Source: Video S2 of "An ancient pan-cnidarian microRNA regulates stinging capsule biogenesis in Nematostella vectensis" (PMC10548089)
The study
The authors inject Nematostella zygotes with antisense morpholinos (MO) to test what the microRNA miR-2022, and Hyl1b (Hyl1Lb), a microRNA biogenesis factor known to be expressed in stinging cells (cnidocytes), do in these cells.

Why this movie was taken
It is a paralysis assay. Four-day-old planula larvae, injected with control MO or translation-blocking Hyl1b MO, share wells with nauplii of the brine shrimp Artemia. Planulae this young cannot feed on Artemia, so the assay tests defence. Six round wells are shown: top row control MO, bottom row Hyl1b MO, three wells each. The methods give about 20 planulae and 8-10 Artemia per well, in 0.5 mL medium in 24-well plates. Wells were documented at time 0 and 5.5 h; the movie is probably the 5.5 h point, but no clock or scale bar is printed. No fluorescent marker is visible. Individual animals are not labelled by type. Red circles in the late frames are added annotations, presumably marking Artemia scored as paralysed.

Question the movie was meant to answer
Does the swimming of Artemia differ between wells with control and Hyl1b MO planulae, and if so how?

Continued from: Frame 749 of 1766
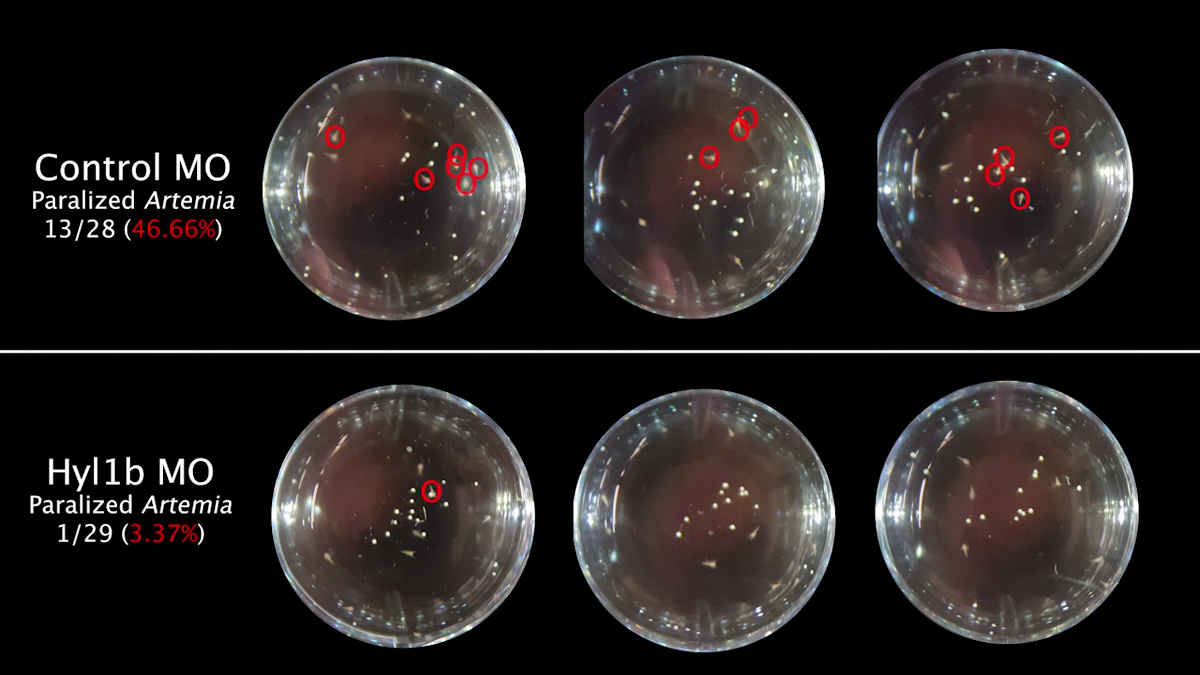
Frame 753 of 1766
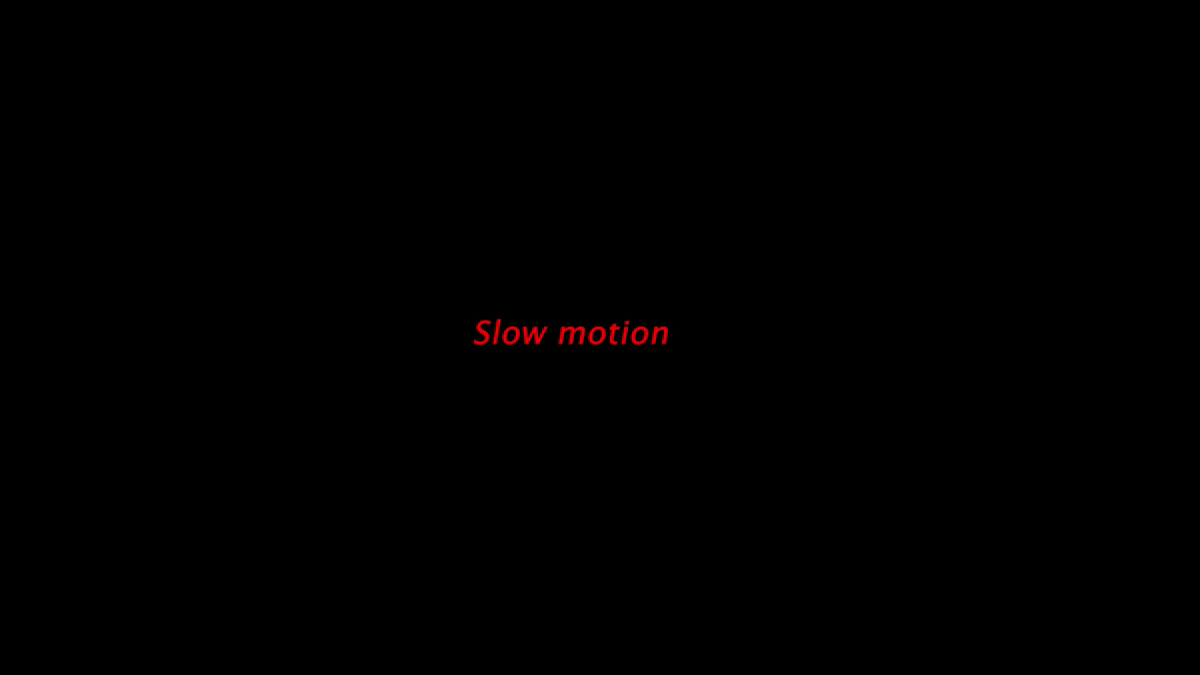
No animal is visible once the wells give way to a card announcing slow motion, so the planulae and nauplii reveal nothing new here. Up to the cut, the 13 circled control nauplii kept their places, while most nauplii beside Hyl1b MO planulae were rowing freely; the clear exception was the one held at a planula in the first knockdown well. The evidence for venom paralysis, and for weaker but not absent stinging after knockdown, therefore stands where it was.

Slower playback could help show how deep the paralysis is. A nauplius normally beats its antennae several times a second, so slowed footage might separate a fully silent animal from one that still twitches without travelling. The second would suggest partial block of nerve or muscle, or a recent sting. Swimming speeds after the card must not be compared directly with those before it: a nauplius that seems sluggish may only be slowed by playback, so the useful comparison is between neighbours in the same footage.

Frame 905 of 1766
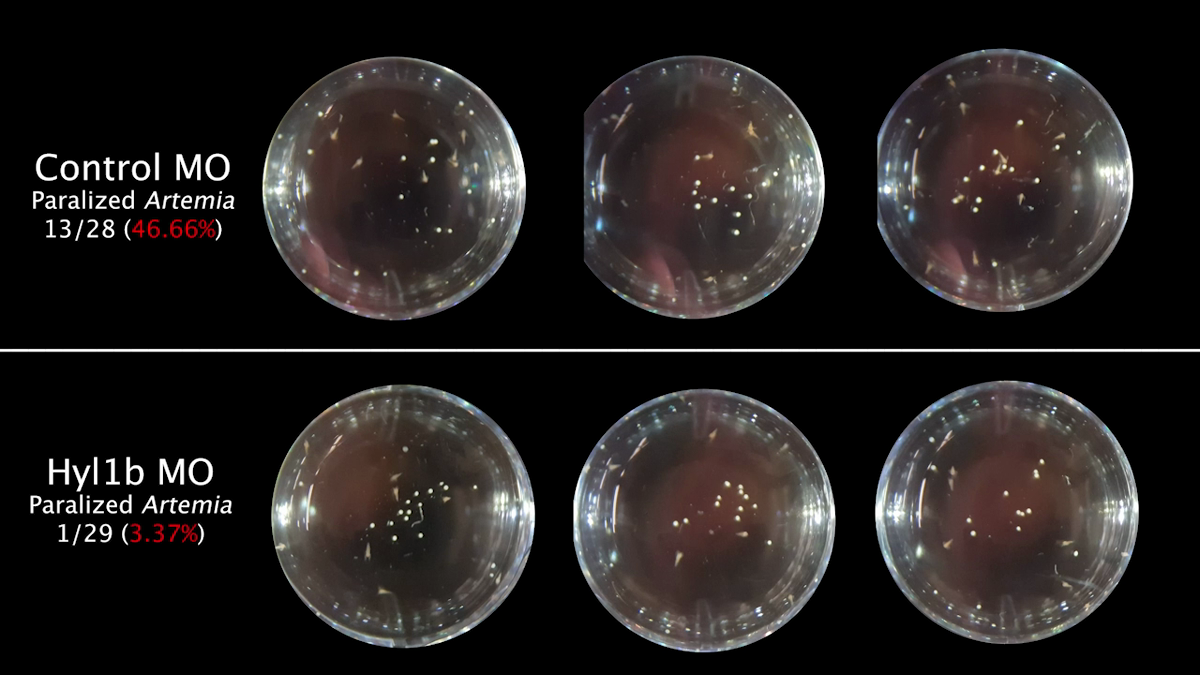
The planulae and nauplii are back in view, but with only the card before them, this single view cannot show which nauplii are rowing and which are paralysed. The layout is familiar: a nauplius lies beside the planula cluster in the middle control well, as the circled animal there did, and another lies at the edge of the cluster in the first Hyl1b MO well. The slow playback is therefore probably the same encounter shown again, not an independent test of stinging. With the circles gone, posture alone does not separate venom-struck from healthy nauplii.

Thin curved strands lie close to planulae in the middle control well and the first knockdown well. They should not be taken for fired nematocyst tubules, which are micrometre-thin or finer and should be invisible at this magnification. Loose fibres or mucus are likelier, and their presence in both groups says nothing about discharge.

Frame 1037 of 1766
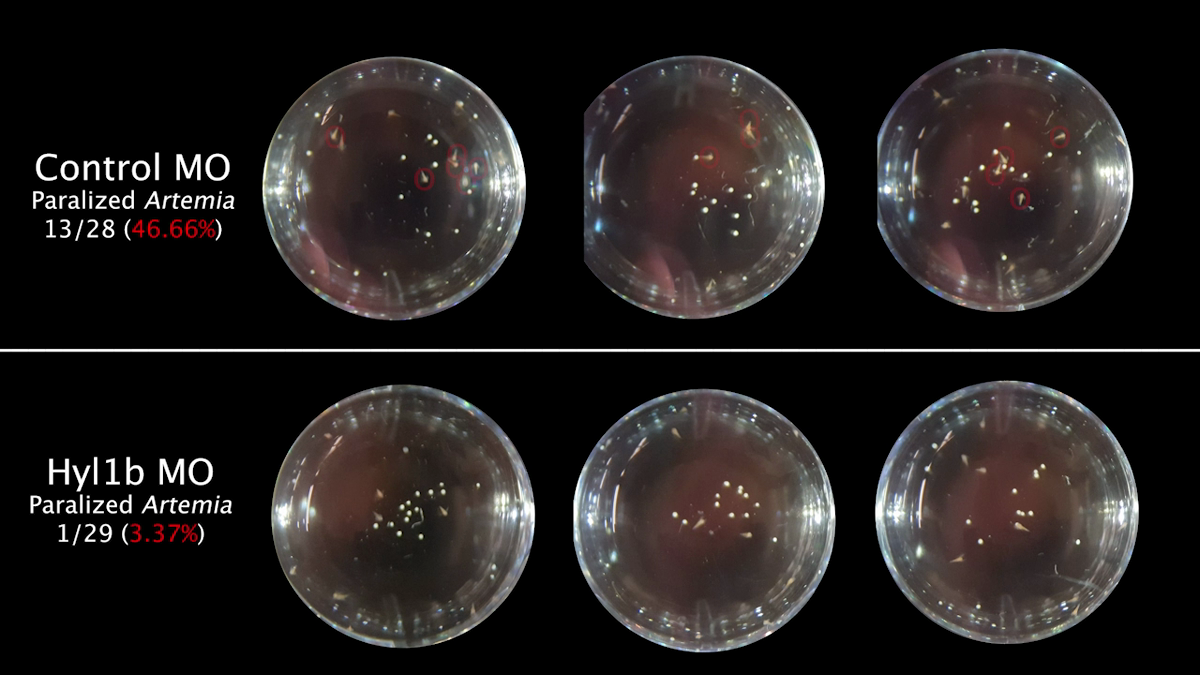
Antennal nerve and muscle are working in nauplii near Hyl1b MO planulae, while the circled control nauplii show no effective rowing in the same slowed footage. In the first knockdown well, two nauplii overlap, separate and change orientation as they advance, and one reaches the planula cluster's edge. In the other two knockdown wells, nauplii also end up beside planulae, so opportunities for stinging persist without a visible arrest of swimming.

In the control wells, the animals being circled again, including the one above the middle well's planulae, keep their places. Most also keep their heading, but one in the first well slowly swings its narrow end by about 10°, and the touching pair near the middle well's wall shifts slightly. Such slow turning without travel could be water drag or feeble residual twitching, so the neuromuscular block need not be complete in every animal.

The arrangement repeats the earlier entry into the cluster, at about one fifth of the speed. It is the same encounter and adds no independent evidence, and weak nematocyst discharge remains inseparable from poor venom delivery or a lack of true contact.

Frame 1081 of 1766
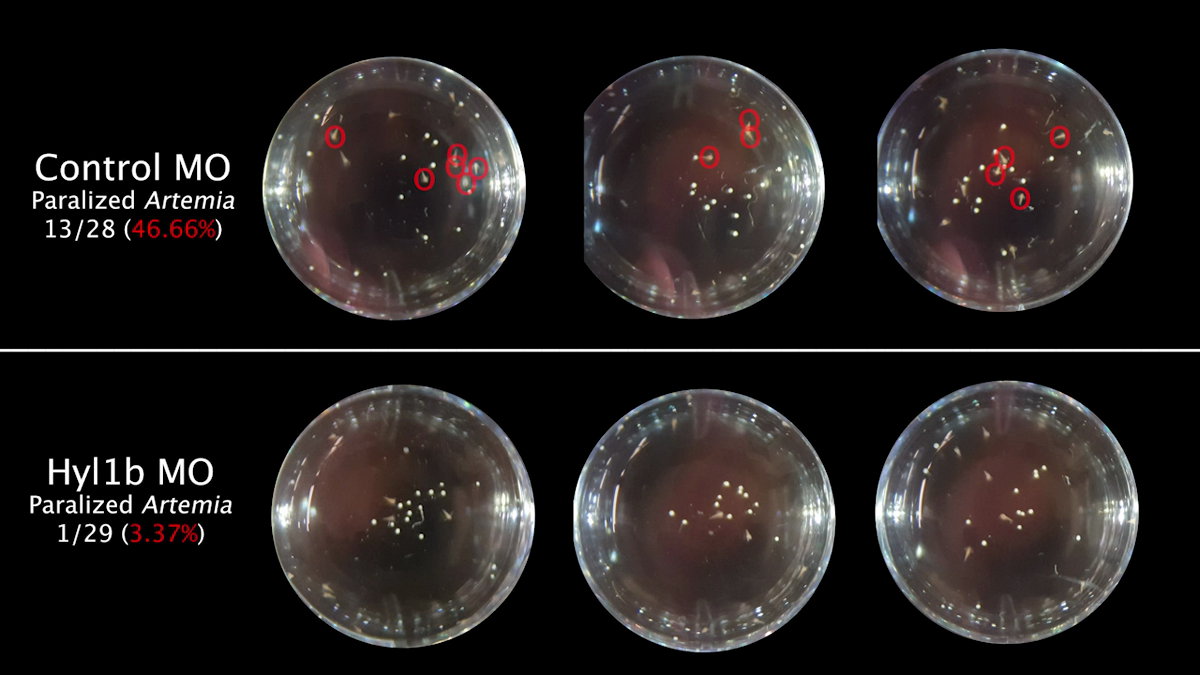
Nauplii in the Hyl1b MO wells keep rowing in and around the planulae, so their antennal nerve and muscle still work at close range. In the first two knockdown wells a nauplius moves from the cluster's margin to a position among or against the larvae. In the third, one beside the planulae shifts inward. None stops in a way that suggests a sting taking effect, although slowed footage covers little real time and a successful sting could act later.

The circled control nauplii, again 13, show no clear travel. In the first well, a free nauplius that had overlapped the wall-side circled animal now lies apart from it, toward the centre, while the circled one stays put. Passive drift should have carried both, so this supports lost propulsion, probably from venom. The geometry matches the earlier close pass and fits a replay, so it adds no new trial. Whether the knockdown weakens discharge, venom content or development remains open.

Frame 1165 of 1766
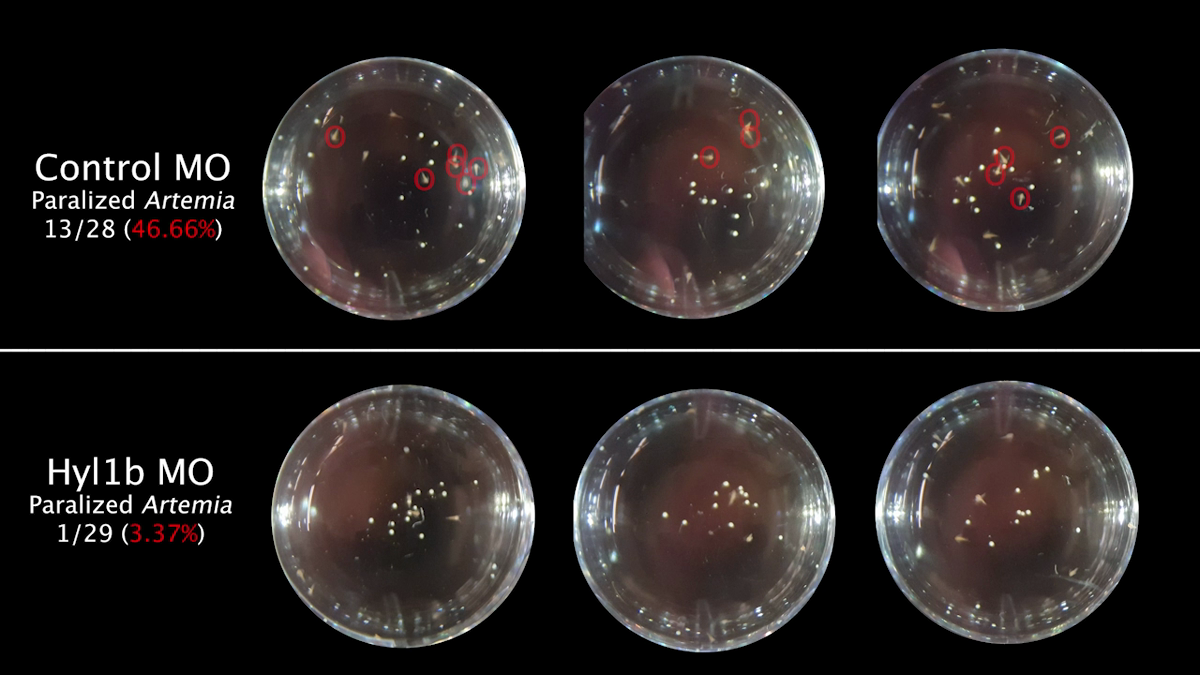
Nauplii beside Hyl1b MO planulae still have working nerve and antennal muscle. In the first knockdown well, a nauplius that was at the cluster's margin rows in among the larvae. In the third, one coming from the outer side reaches a planula while others change heading. Nothing freezes at these close positions. If the bodies truly touch, few capsules fired or little effective venom got in, although slowed playback leaves little real time for a sting to act.

The circled control nauplii hold their places until their marks begin to fade. In the first control well, a free nauplius rows away toward the centre from the circled animal near the upper wall, which stays put. Drift or poor water would probably affect both, so individual loss of propulsion, most likely from earlier stinging, fits better. Some planulae glide a body diameter or two on their cilia meanwhile, in both groups, but nauplii go several times faster, so nauplius swimming probably drives most encounters. Differences in defence would then depend mainly on what happens at contact, which this view cannot resolve.

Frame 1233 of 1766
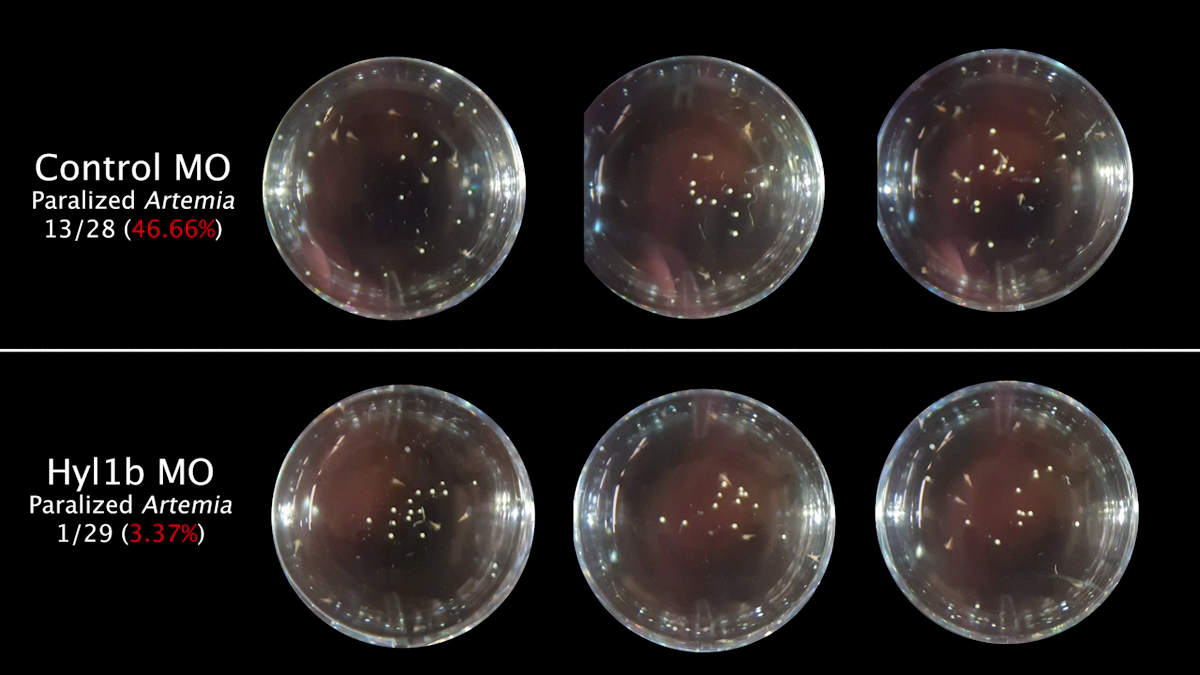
Nauplii among the Hyl1b MO planulae can still row away, so even close quarters with these larvae leave antennal nerve and muscle working. In the first knockdown well, the nauplius that had entered the cluster is no longer clearly among the larvae, and one now lies in open water just outside it. Nauplii in the other two wells also change place or heading. A touch, if there was one, did not stop them within this short slowed interval.

The control animals stay where they are after the circles fade. In the middle well, one lies with its narrow end almost against a planula. The planula begins to slide off and a narrow gap opens, while the nauplius keeps its place and heading. Its stillness therefore does not depend on being pressed against that larva, which favours lost propulsion, probably from venom, over simple tethering. An uncircled nauplius low in that well still shifts and turns, and another low in the third travels, so the loss of propulsion remains specific to individuals, as expected from stings rather than bad water.

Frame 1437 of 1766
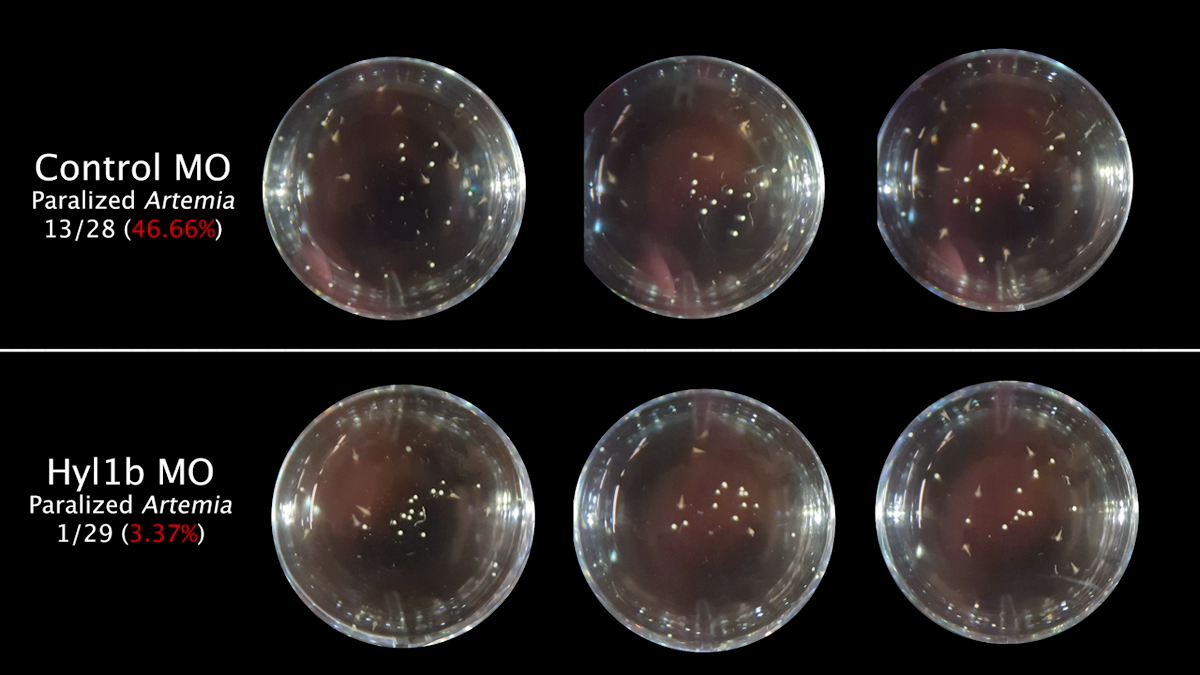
Ciliary swimming works in both groups: a control planula in the first well glides steadily toward the lower wall, while an outlying Hyl1b MO planula in the second well closes on its neighbour, and others trace arcs or small circles. The knockdown larvae are not immobile. This argues against gross motor failure, though not against delayed cnidocyte development.

Nauplii beside Hyl1b MO planulae keep rowing. In the first well, two meet in open water on the side away from the wall and then advance together to an outlying planula, while another approaches a separate group of outlying larvae from the wall side. Those at the second well's cluster have largely dispersed, one toward the upper wall. One stays beside that cluster, turning on the spot without travelling. Its visible turning shows that its muscles still work, so failure to travel alone is not paralysis.

The stationary nauplii in the middle control well still hold their places. The planula that lay against one of them has now moved clearly off its narrow end, and the nauplius has not stirred. A tethered animal should be tugged or released into swimming when its captor leaves, so lasting loss of propulsion fits better than tethering.

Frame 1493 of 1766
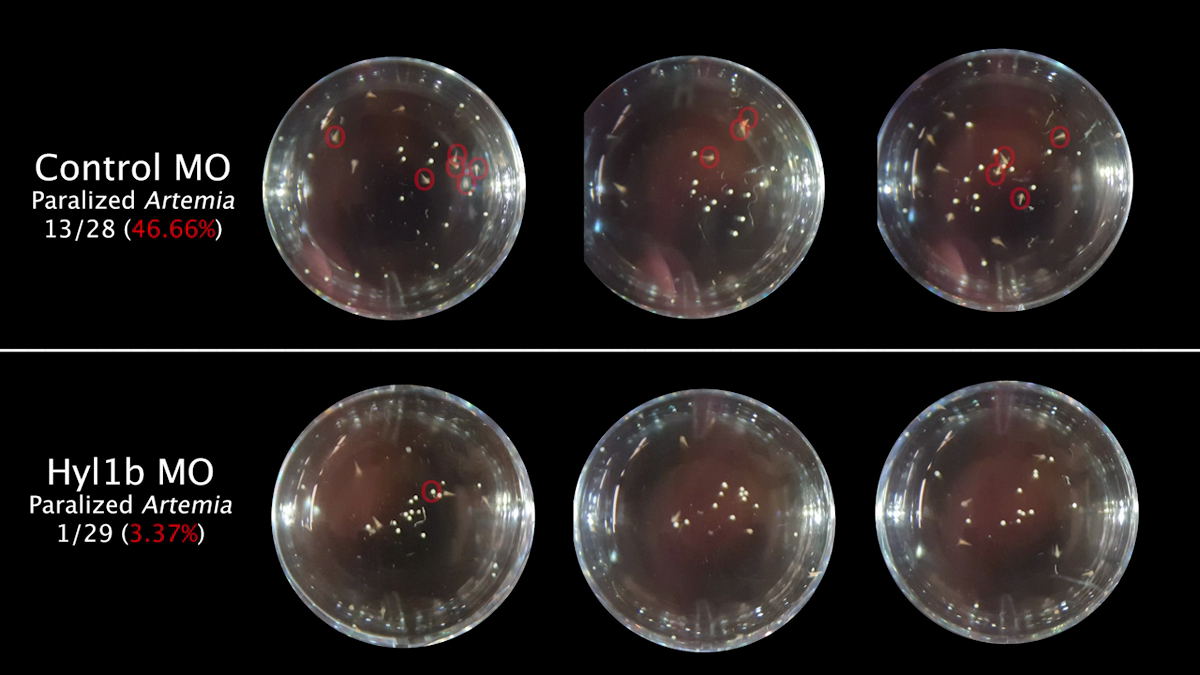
A nauplius in the first Hyl1b MO well rows up to outlying planulae from the wall side. It meets one larva, which is displaced, and ends close to the planula inside the lone knockdown circle, so it may be the animal the authors meant to mark. It is still propelling itself when it arrives. In the second knockdown well, a nauplius moves down onto an outlying planula while another continues toward the upper wall. No arrest follows yet, but the slowed interval is brief.

The uncircled nauplius on the open, inward side of the first control well has good antennal control: it travels about a body length while turning toward the upper wall, as part of a wide curve. Uneven rowing on the two sides would turn it this way.

The 13 animals being circled again do not travel. One in the first well has slowly turned, by about 30° since playback began, without leaving its place; drag from passing swimmers or a few weak strokes could do this. In the middle well the nauplius once touched by a planula lies still although the larva has slid away. A deep neuromuscular block fits most of them, though fine twitches remain unresolved.

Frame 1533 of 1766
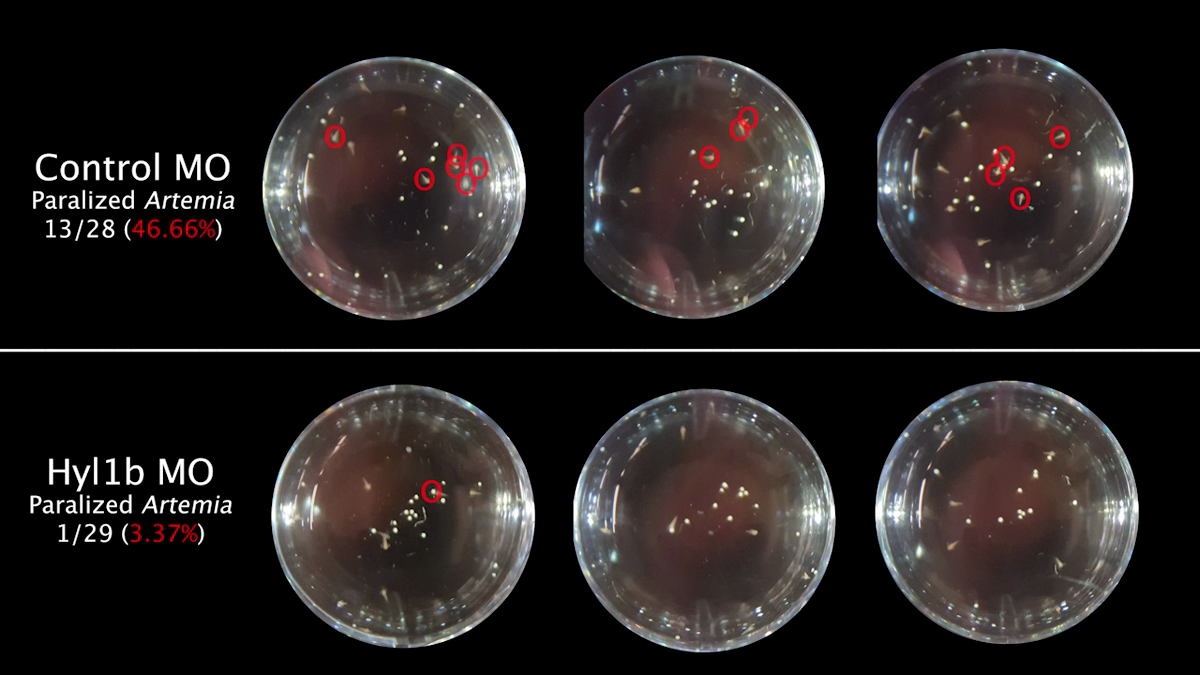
A nauplius reaches the circled Hyl1b MO planula and stops there. It closes the last gap, its broad front end settles against the larva, and its body then only rocks while a neighbour toward the wall continues to turn and row. Forward rowing lost at the moment of apparent contact suggests that nematocysts have fired and tethered it, perhaps with venom beginning to act. The discharge cannot be seen, and a brief pause would look similar at first. What stays at the circle's centre is still the planula; the nauplius overlaps the circle's edge, which makes it hard to see.

The second knockdown well offers a comparison. There a nauplius overlaps an outlying planula throughout and shifts with it without yet leaving, while another keeps heading toward the upper wall. In the first well, two others move along the outer edge of the cluster.

The 13 circled control nauplii keep their places. An uncircled one low in the third well travels a short way, but the uncircled one near the upper wall of the first well still barely advances. Failure to travel is therefore not unique to the scored animals, and rest or a mild, sublethal sting could explain that one.

